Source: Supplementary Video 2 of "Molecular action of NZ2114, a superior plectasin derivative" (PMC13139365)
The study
The authors compare the peptide antibiotic plectasin with its triple mutant NZ2114 (D9N, M13L, Q14R). Both target Lipid II, a precursor of the bacterial cell wall. They use NMR, binding assays and high-speed atomic force microscopy (HS-AFM), and ask what calcium ions do to each peptide's action.

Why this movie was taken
It is the with-calcium half of a pair; Supplementary Video 1 is the same experiment without calcium. No cells are filmed. The sample is a supported lipid bilayer of DOPC and DOPG (equal molar amounts) with 1% Lipid II on mica, in PBS with 1 mM CaCl2. NZ2114 is added to the recording chamber to a final 1 µM; the exact moment of addition relative to the printed clock is not stated. Single panel, no fluorescent markers: HS-AFM in amplitude modulation mode, where the colour scale normally shows surface height (brighter is higher), though no height scale is given. Images were acquired at 0.5 frames per second; the clock runs from 0 to 998 s. Scale bar 200 nm.

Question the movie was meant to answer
What, if anything, changes on the Lipid II-containing membrane surface over time when NZ2114 and calcium are both present?

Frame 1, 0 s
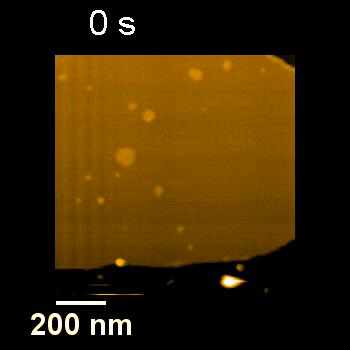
The system is a stripped-down bacterial membrane: a fluid bilayer of zwitterionic DOPC and anionic DOPG on mica, with 1% Lipid II. In a living bacterium, Lipid II carries a peptidoglycan building block across the membrane on a long lipid tail, and wall synthases use the block outside. Plectasin-type peptides are known to grip Lipid II's pyrophosphate and head-group sugar, withholding it from those enzymes, and earlier work shows plectasin assembling on membranes into larger, calcium-sensitive structures. Calcium can also bridge DOPG phosphates, so it may act on the lipids as well as on NZ2114. The experiment asks whether peptide and calcium together build assemblies, reorganise the lipid or damage the bilayer.

At clock zero the bilayer is a continuous, mostly smooth sheet with no visible pores, ending at edges where the lower surface, presumably bare mica, is exposed. A dozen or so slightly raised, rounded patches already dot it, the largest about 80 nm across, far larger than single peptides. They could be early NZ2114–Lipid II clusters, calcium-gathered lipid domains or adsorbed material; with the addition time unknown, one frame cannot decide. The tall particles at the edge and on the mica are probably unspread vesicles or aggregates. Growth or new patches would favour ongoing assembly.

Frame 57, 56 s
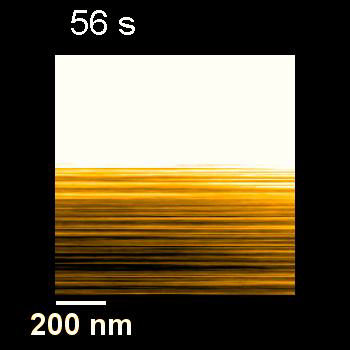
For the first 48 s the membrane stayed at rest: the raised patches kept roughly their size, number and arrangement, and the bilayer edge neither retreated nor opened into holes. This steadiness argues against ongoing assembly. One small, faint particle, apparently the same one throughout, wandered nearly 200 nm while the larger patches barely moved, which suggests material sliding on or in a fluid bilayer beside patches that diffuse slowly or are pinned to the mica.

At 56 s the whole surface disappears into saturation and streaks because the tip has lost stable tracking, so this is not membrane rupture or a sudden peptide coat. Pipetting NZ2114 into the chamber could disturb the cantilever this way, but so could retuning. In earlier plectasin HS-AFM films of this kind, the clock ran from peptide addition (PMC11222147). If that holds here, NZ2114 is already present and the quiet period is a lag before visible assembly; if it went in at 56 s, this is a peptide-free baseline. The recovered surface must show whether anything changed.

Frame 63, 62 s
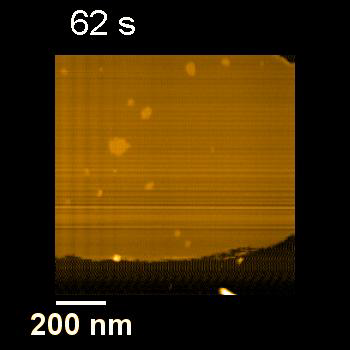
The bilayer came through the disturbance intact, supporting the earlier reading that the blank interval was lost tip tracking. By 62 s it is again a continuous sheet ending at the same kind of exposed edge, with no visible pores. About a dozen raised patches remain, the largest still roughly 80 nm across, so they were not swept off and are probably embedded in the membrane or firmly held on it. The horizontal bands crossing the sheet are residual tip instability rather than peptide fibrils.

If NZ2114 went in during this interval, it caused no immediate lysis and no visible assembly within seconds. That does not exclude binding: the peptide must first mix through the chamber, and single NZ2114–Lipid II complexes, only a few nanometres across and probably diffusing quickly in the bilayer, would blur out at one image every 2 s. Only slow-moving clusters would show, and building those probably requires many bound complexes to meet.

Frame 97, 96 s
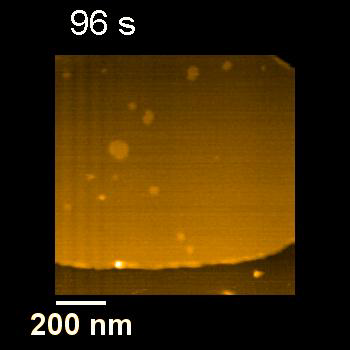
The bilayer and its patches stayed essentially unchanged for another 34 s, with no new clusters, pores or fibrils now that tracking is steady enough to reveal them. The largest patch is still about 80 nm across and its neighbours keep their arrangement. The membrane edge shifts along with the patches, so this is mostly stage drift, not spreading. Mica and membrane brighten together, which points to a changing height baseline rather than a peptide coat.

One particle on the mica slid roughly 50 nm relative to the patches late in the interval, probably nudged by the tip, so it is only loosely adsorbed.

If NZ2114 is present, any Lipid II complexes are still too small, mobile or sparse to see. Peptide delivery may still be incomplete, or assembly may need a slow nucleation step. The patches came through the 56 s disturbance unchanged, which shows they are stable, but does not tell whether they formed before or with the peptide; calcium-gathered lipid and adsorbed matter also remain indistinguishable.

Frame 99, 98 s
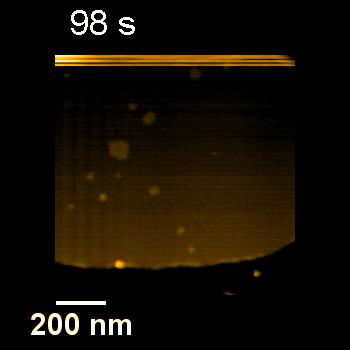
The membrane itself did not visibly change in these 2 s: the bilayer is still continuous, its edge has not retreated, and the largest patch remains about 80 nm across. The membrane and mica darken together after a few saturated scan lines, so this is a height-baseline jump, not thinning. Faint particles missing near those lines may simply have been clipped.

The raised patches do not all move together. One small patch near the membrane edge shifted roughly 25 nm while its close neighbour and the largest patch stayed almost still, and a few other small ones moved 10–15 nm. This is probably slow lateral diffusion in a fluid bilayer, though tip nudging could contribute. Single lipids typically travel much farther in 2 s, so these patches are probably large or dragged by the mica.

The brief disturbance could be another chamber or feedback adjustment; the movie cannot tie either this one or the 56 s loss to peptide addition. NZ2114 assembly is still not visible.

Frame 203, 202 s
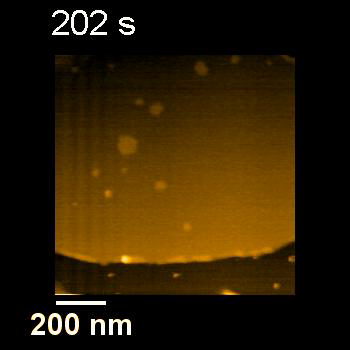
The bilayer stayed intact for another 104 s, and NZ2114 with calcium, if both are present, still produced no visible pores, growing clusters or fibrils. The largest patch remains about 80 nm across, most others keep their arrangement, and the membrane edge shifts with them, so the shared movement is drift.

The one lasting change involves two small patches near that edge. They drew together from roughly 90 nm apart to about 45 nm by 132 s, and only one remains from 150 s onward. Coalescence of two slowly diffusing patches is plausible and would suit fluid, domain-like material, but the survivor is not clearly larger, so the other may instead have been lost or carried off by the tip. A faint wandering particle on the sheet is also missing from 150 s.

Particles on the mica appear, vanish and reposition without a steady build-up, consistent with weak adsorption and tip-driven movement rather than membrane assembly. Small or fast-moving NZ2114–Lipid II complexes could still be present unseen.

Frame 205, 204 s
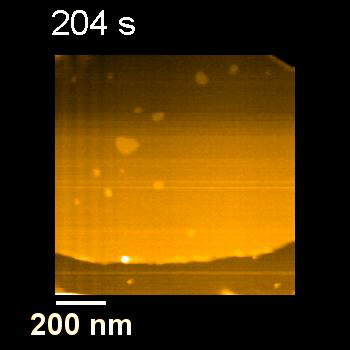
The bilayer probably did not reorganise in these 2 s; it was disturbed while being scanned. Membrane and mica brighten together partway down the image, so a height-baseline shift explains this better than a layer of NZ2114 would. The patches farthest from the lower membrane edge are displaced by roughly 35 nm as a group, while that edge stays put. The largest patch, lying between these regions, looks flattened and skewed, most likely by this mid-scan distortion rather than by growth or fusion. The same displacement brings more of a gap at the far corner into view; a trace of its rim was already visible, so it is not evidence of a new pore.

The small patch nearest the lower edge moved about 30 nm while the edge stayed still, compatible with slow diffusion or a tip push. Loose particles on the mica also rearranged.

This disturbance is another candidate for peptide addition, leaving the start of NZ2114 exposure uncertain. No assembly is yet visible.

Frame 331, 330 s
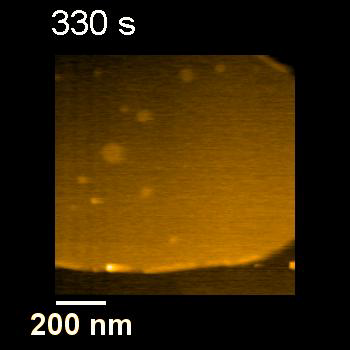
The bilayer came through another two minutes intact, with no isolated NZ2114 clusters, fibrils or pores resolved. The patches recover the arrangement they had before the 204 s disturbance, and the largest is round again, about 80 nm or slightly more across, so its skewed shape was scan distortion. The edge and the tall particle on it shift with the patches, so the sheet is neither spreading nor retreating.

The exposed edge may be where the first slow change is occurring. A thin, broken raised line along it has become slightly stronger, from about 0.4 to 0.6 of the largest patch's relief, and more continuous. Material, possibly NZ2114 with Lipid II, may be collecting there; plectasin on DOPC membranes is known to assemble from the membrane edge inward (PMC11222147). Lipid rearrangement or tip action remains possible.

One faint patch moved closer to its neighbour, from roughly 130 to 95 nm, and has since dimmed. A tiny spot beside the largest patch is gone by 246 s. Slow diffusion or weak attachment could explain both.

By 330 s patches and edge look softer, most likely from poorer tip tracking rather than a masking peptide layer.

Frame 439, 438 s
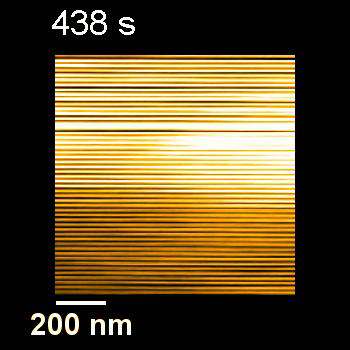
The interior of the bilayer kept its resting state until at least 402 s: the largest patch stayed about 80 nm across, and no separate NZ2114 clusters, fibrils or pores appeared. The edge held its position but kept gaining raised material. Its relief has climbed from about a quarter of the largest patch's at the start to about 0.7, and roughly 70% of its length now carries a raised line. Patch and edge contrast sharpened together at 348 s, then softened again, so the blur at 330 s was poor tip tracking, whereas the rim gained against the patches throughout and is probably real accumulation. One small patch drifted closer to its neighbour, from roughly 85 to 65 nm, without merging, which fits slow lateral diffusion.

By 420 s membrane and mica had faded together, probably because the tip was barely tracking the surface. The saturated, full-width stripes at 438 s carry no membrane structure, so they show neither rupture nor peptide coating. If the rim is peptide assembly, NZ2114 was already acting before this loss, which would make a first addition now less likely. What happened after 402 s must be judged once tracking returns.

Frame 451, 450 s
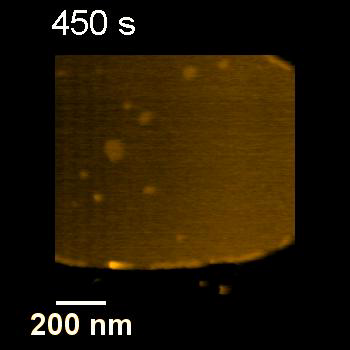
The bilayer has come through the tracking loss intact. By 450 s it is again a continuous sheet with no resolved pores or fibrils, still ending at the curved edge above bare mica and at the gap in the far corner. The blank period therefore hid no lasting rupture, although a brief defect that resealed cannot be excluded.

About ten raised patches remain in a recognisable arrangement. The largest is still about 80 nm across, and the two small patches near it remain separate, about 90 nm apart. Their survival suggests they are held in or firmly on the membrane, while a few loose particles still lie on the mica.

The raised rim also survived and now runs along most of the exposed edge, at about 0.8 of the largest patch's relief. Its continued strength across the blank interval suggests a stable deposit rather than a scanning effect. The long saturation, until partway through 448 s, would fit a substantial chamber disturbance, but the movie does not say of what kind. Single NZ2114–Lipid II complexes could be forming unresolved across the interior.

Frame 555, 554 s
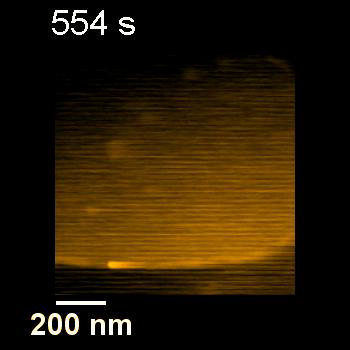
The interior stayed largely at rest, with the edge in place, the largest patch still about 80 nm across, and no NZ2114 fibrils, pores or spreading clusters resolved through 536 s. The rim along the exposed edge kept building: it now carries about 0.9 of the largest patch's relief over nearly all of its length and is about 15 nm wide, while the patches themselves have not grown. Material is therefore probably accumulating selectively at the bilayer's open edge.

Two small patches between the largest patch and the lower edge closed from roughly 105 to 80 nm apart by 468 s, and a single spot remained by 484 s. That spot then moved about 75 nm toward the edge by 502 s and stayed near there. Its neighbours held their arrangement, so this was local mobility rather than drift. Fusion of fluid patches is plausible, as in the earlier pair, but the survivor is not clearly larger, so detachment or tip-driven loss remains possible. A patch pair nearer the far corner came no closer than about 80 nm.

By 554 s stripes cross membrane and mica alike while the largest patch and edge remain faintly visible, so tip tracking is failing again. This is not evidence of a peptide coat.

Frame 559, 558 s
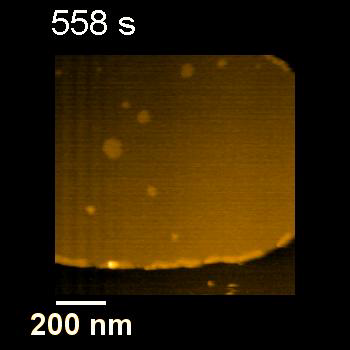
The bilayer did not visibly reorganise in these 4 s; the tip regained tracking and shows the sheet still intact. The patches sharpen in the same places where their blurred outlines lay. The largest remains about 80 nm across, its two nearer neighbours are still separate at roughly 85 nm, and there are no resolved pores or fibrils. Membrane and mica brighten and then darken together, so this reflects a shifting height baseline rather than NZ2114 binding and leaving.

The clear view shows how far the edge has changed. It now carries a raised, slightly broken rim roughly 20–30 nm wide, as high as the largest patch, seen also at the far-corner gap; at the start the lower edge was almost level with the sheet. The rim did not form in these seconds but is the product of several minutes of thickening. NZ2114–Lipid II assembling from exposed edges is plausible, though gathered lipid would look the same. Because the same tip sees patches of unchanged size, tip response alone cannot explain it.

One mica particle is broken into streaks, consistent with loose material being moved as the tip passes.

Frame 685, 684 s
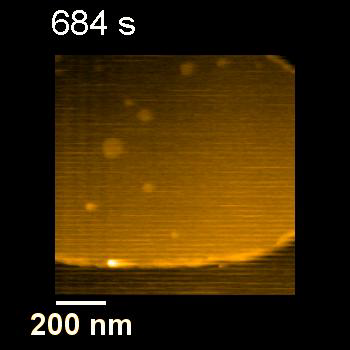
The membrane interior stayed in its resting state for another two minutes: the sheet is unbroken, the largest patch is still about 80 nm across, and no NZ2114 fibrils, pores or growing clusters are resolved. The raised rim has nearly stopped growing at the lower edge, at about 20 nm wide and level with or slightly above the largest patch, and has not spread inward. Edge assembly, if that is what it is, has therefore filled the border without yet invading the sheet; supply or a nucleation step may limit it. The rim's smoother outline at 684 s comes with streaks and softer patches, so poorer tip tracking is the likelier cause.

The two small patches near the largest one closed from about 85 to 65 nm by 600 s, then separated again to about 85 nm. That reversal fits slow, undirected diffusion in a fluid bilayer better than steady attraction or calcium bridging between patches.

On the mica, fragments touched the edge briefly around 600 s, and a long-resident particle was gone by 684 s, when a small spot sat on the rim nearby. It may have been pushed there by the tip or simply lost; neither shows peptide assembly.

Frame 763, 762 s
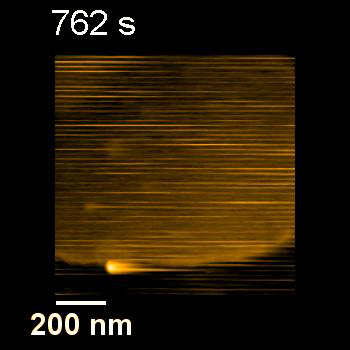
The membrane has begun to change beyond its rim, at two separate sites. A raised domain appeared at the far corner opposite the gap, where there had been only small, faint spots. It reached roughly 45 nm into view by 724 s and about 100 nm by 748 s, with a smooth, rounded front. The other patches and the membrane edge held their places, so stage drift did not bring it in.

From about 750 s a second domain spread into the sheet from the rim around the tall particle on the lower edge, reaching roughly 130 nm wide and 60 nm deep by 756 s. Growth at an exposed edge that already carried raised material favours assembly starting from edges, as described for plectasin on DOPC bilayers (PMC11222147). Its relief resembles that of the rim and older patches. NZ2114–Lipid II assembly is thus the likelier reading, but a lipid domain growing or sliding in would look similar; the movie cannot identify composition.

By 762 s stripes obscure both domains. The largest patch and edge remain faintly visible, with no sign of bilayer rupture. Whether the domains keep advancing is the key test.

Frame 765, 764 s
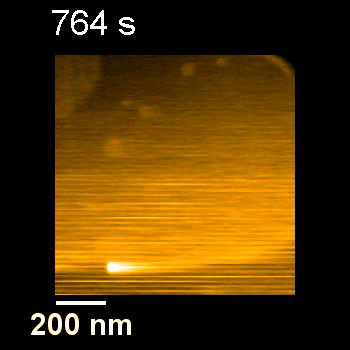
The corner domain kept advancing, so the membrane surface is changing rather than fluctuating. At the far corner opposite the gap, its front now lies roughly 185 nm into view, against about 100 nm at 748 s, an average of about 5 nm per second. The largest patch, still about 80 nm across, its two neighbours about 85 nm apart, and the gap rim held their places, so drift does not explain the advance. The second domain, at the lower edge, is lost in streaks and cannot be compared.

Continuing growth fits calcium-supported NZ2114–Lipid II assembly, but also a spreading lipid domain or a bilayer fragment sliding in. With only 1% Lipid II, a dense peptide layer would have to gather Lipid II from a wider area or hold many peptides without one each; plectasin with calcium does form a dense carpet on this lipid mixture (PMC11222147). The older patches did not visibly enlarge, so growth runs from the corner and the edge rather than from every patch.

Nearer the lower edge, membrane and mica brighten together, a baseline shift that cannot be read as a peptide coat.

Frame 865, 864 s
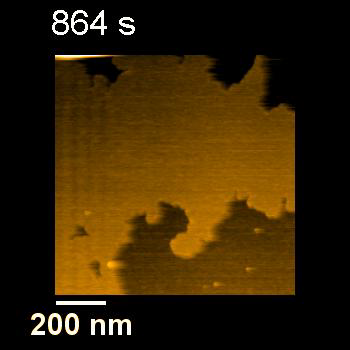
The membrane underwent a surface-wide transition. Raised material spread from the corner and thickened edge, enclosing by 780 s a roughly 850 nm island of original bilayer; by 796 s the island was gone, its margin closing at over 25 nm/s on each side. The older patches merged into the new surface except one small spot, which stayed visible, so it is probably taller.

The sheet contracted over much of its edge. The lower edge retreated up to about 270 nm locally, leaving a tongue, new gaps opened, and cover fell from about 86% to 72% of the view. At the lower corner it instead gained area: tall bodies arrived over a fresh notch from 778 s, and sheet lay there by 792 s, probably lipid spreading from them. One remaining body vanished by 808 s beside a small gap. Since 814 s the outline, first rounded and then jagged, has barely changed, which a dense, stiff peptide-loaded sheet would explain. It resembles the calcium-dependent plectasin carpet (PMC11222147), although height and composition are not reported here.

The exposed mica became grainy from about 810 s and cleared by 856–860 s, so material adsorbed only transiently.

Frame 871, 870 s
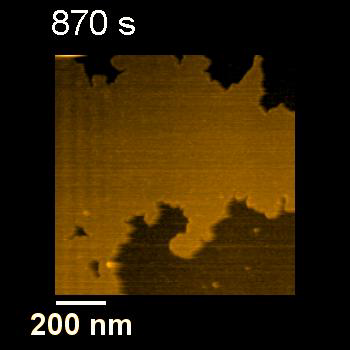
The transformed membrane is holding its shape rather than still spreading or retreating. Its ragged margins, the tongue and the two small gaps of roughly 50-60 nm beside the lower edge all return in place after a brief loss of tip tracking at 866-868 s. The edges look crisper only because tracking improved. This disturbance comes well after the transition, so it cannot have triggered it.

The persistence of small, irregular gaps supports a stiff or strongly mica-held sheet. In a freely fluid bilayer, line tension would be expected to round or close holes this small, although mica friction could also trap them. The tongue's rounded end cautions that stiffness may not be uniform. NZ2114 and calcium probably restrict lipid movement together, but the sheet's composition remains unresolved.

The few particles on the mica barely moved. With the edges sharp again, the mica still shows no obvious coarse grain, so the earlier graininess may have been transient or imaging-dependent rather than a lasting adsorbed layer.

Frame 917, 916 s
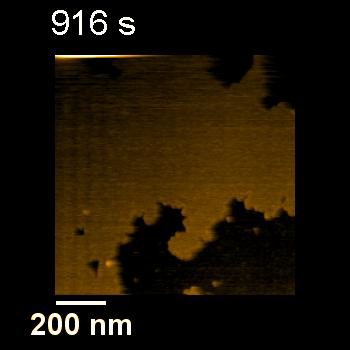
The transformed membrane mostly held its shape, but it is not completely frozen. The tongue and the long ragged margins stayed in place, while the upper small gap beside the lower edge shrank from about 60 to 40 nm, mostly by 900 s, and the narrow slit in the lower margin nearly closed. The neighbouring gap became more angular without clearly closing. Lipid, perhaps with bound NZ2114, is probably still creeping or adding locally at exposed edges. Irregular outlines that persist during this filling still favour a stiff or mica-pinned sheet over a freely fluid one.

On the mica, a raised patch roughly 70–80 nm across appeared by 892 s and stayed. It could be a membrane fragment or a peptide–lipid aggregate. The mica keeps only faint texture; the coarse grain seen soon after the transition has not come back, so whatever adsorbed then was probably removed, flattened or joined to the sheet.

By 916 s membrane and mica darken together, which is a baseline shift rather than thinning.

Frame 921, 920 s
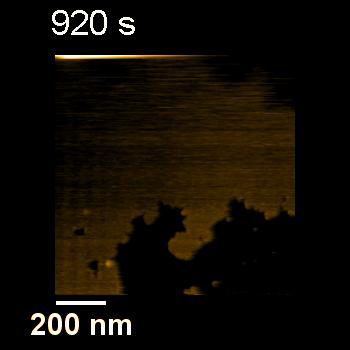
The transformed membrane held its shape over these 4 s, with no resolved spreading, retreat or rupture. Its ragged lower margin, the tongue and the two small gaps beside that margin all keep their positions, and the upper gap stays about 40 nm across, so any further filling is too slow to detect here. At 918 s both gaps looked shallow and the margin smeared along the scan direction, but the gaps were dark again by 920 s; this was the tip failing to follow the steps down, not lipid or NZ2114 filling them.

Membrane and mica brightened and then darkened together, so the mica's lost grain at 920 s is probably clipped rather than desorbed. The gaps at the opposite side were sharp and jagged at 918 s but cannot be judged now. A tiny dark spot near the tongue's base could be a new defect, but needs to persist. The stable, irregular edges still fit a stiff or mica-held sheet, though 4 s adds little to that case.

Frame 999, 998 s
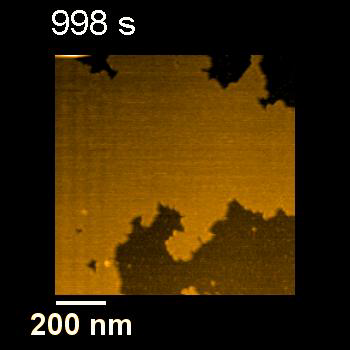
The last smooth-edged part of the membrane has taken on the ragged form of the rest. The tongue kept a rounded end through 960 s, but by 972 s it was angular and by 998 s finely scalloped, while hardly changing in size. A fluid edge should be smoothed by line tension, so NZ2114 and calcium have probably stiffened this late region too; material adding unevenly at its edge, or tip damage, could also roughen it. The tiny dark spot at its base persisted and became a narrow notch.

The upper small gap shrank from about 40 to 20 nm by 960 s, and its neighbour became a compact triangle, so slow local filling continues. The long margins and opposite gaps otherwise hold, and faint mica texture is visible again, supporting clipping at 920 s.

The movie therefore ends with a reorganised, torn but persistent sheet, not a dissolved one. In the calcium-free companion movie, scattered clusters tens of nanometres across crowd a membrane that keeps a smooth outline by 800 s, with no sweeping front or jagged edge. Calcium therefore probably directs the form of the change, although these are single films and composition remains unresolved.

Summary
In bacteria, plectasin-type peptides are known to bind Lipid II and withhold it from wall synthesis. Here NZ2114 and calcium meet a simplified membrane of DOPC, anionic DOPG and 1% Lipid II.

From 0 to about 710 s the bilayer's interior stayed continuous, with about a dozen raised patches, the largest about 80 nm across. Small patches moved, and two pairs each became one spot, by fusion or loss. The exposed edge did change: from about 200 s a raised rim thickened until, by about 560 s, it was some 20 nm wide and as high as the patches. Several tracking losses left the membrane intact; none can be tied to peptide addition.

By 724 s a raised domain entered at one corner, advancing about 5 nm/s to 764 s, and from about 750 s a second grew from the rim. By 780 s raised material enclosed an island of original bilayer that was gone by 796 s. All but one small patch merged into the new surface. The sheet retreated up to about 270 nm locally and gaps opened, cutting cover from about 86% to 72%, although one corner gained sheet after tall bodies arrived there. From 814 s its ragged outline largely persisted to 998 s, while small gaps slowly narrowed. NZ2114 and calcium probably condensed and stiffened the sheet.

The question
The Lipid II-containing membrane changes markedly: slowly at its edges, then suddenly everywhere. A raised phase spreads from the far corner and exposed edges, replaces the original surface, and leaves a jagged sheet with new gaps and more bare mica. Frames at 0 and 202 s show the resting membrane, 558 s the rim, 756–768 s the two domains, 780–796 s the takeover, and 814–998 s the outcome.

The calcium-free companion looks different: from about 400 s scattered clusters tens of nanometres across appear and crowd the membrane by 800 s, without a sweeping front or jagged retreat. That parallels plectasin, which forms a loose, dynamic structure on this lipid mixture without calcium and a dense carpet with it (PMC11222147). Calcium thus probably sets the form of NZ2114's assembly. Each condition is one film, however; addition time, composition and true height are unknown, tracking was poor during part of the transition, and no peptide lattice is resolved. Lipid II's role needs a membrane without it.

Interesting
First, slow rim thickening over minutes preceded a fast front, averaging 5 nm/s and later over 25 nm/s. This suggests edge-started, cooperative assembly; plectasin on DOPC also grows inward from the membrane edge, and on DOPC/DOPG with calcium appears abruptly above a threshold concentration (PMC11222147). The rim growth and advance are clear; the mechanism is uncertain. Timed injection across NZ2114 and calcium concentrations would test it.

Second, the older patches did not visibly seed growth, yet nearly all merged into a phase of similar relief. They may be the same material, trapped or starved of supply, or merely similar in height. Confidence is low. Calibrated height profiles and labelled Lipid II, DOPG and peptide, also imaged before addition, could decide.

Third, rounded edges became jagged as bare area grew, suggesting lateral contraction into a stiffer sheet. Confidence is moderate, since mica pinning, lipid loss or tip damage could contribute. Photobleaching recovery, force mapping, gentler scanning and free-standing vesicles would test this, and adding EDTA would show whether calcium maintains it.

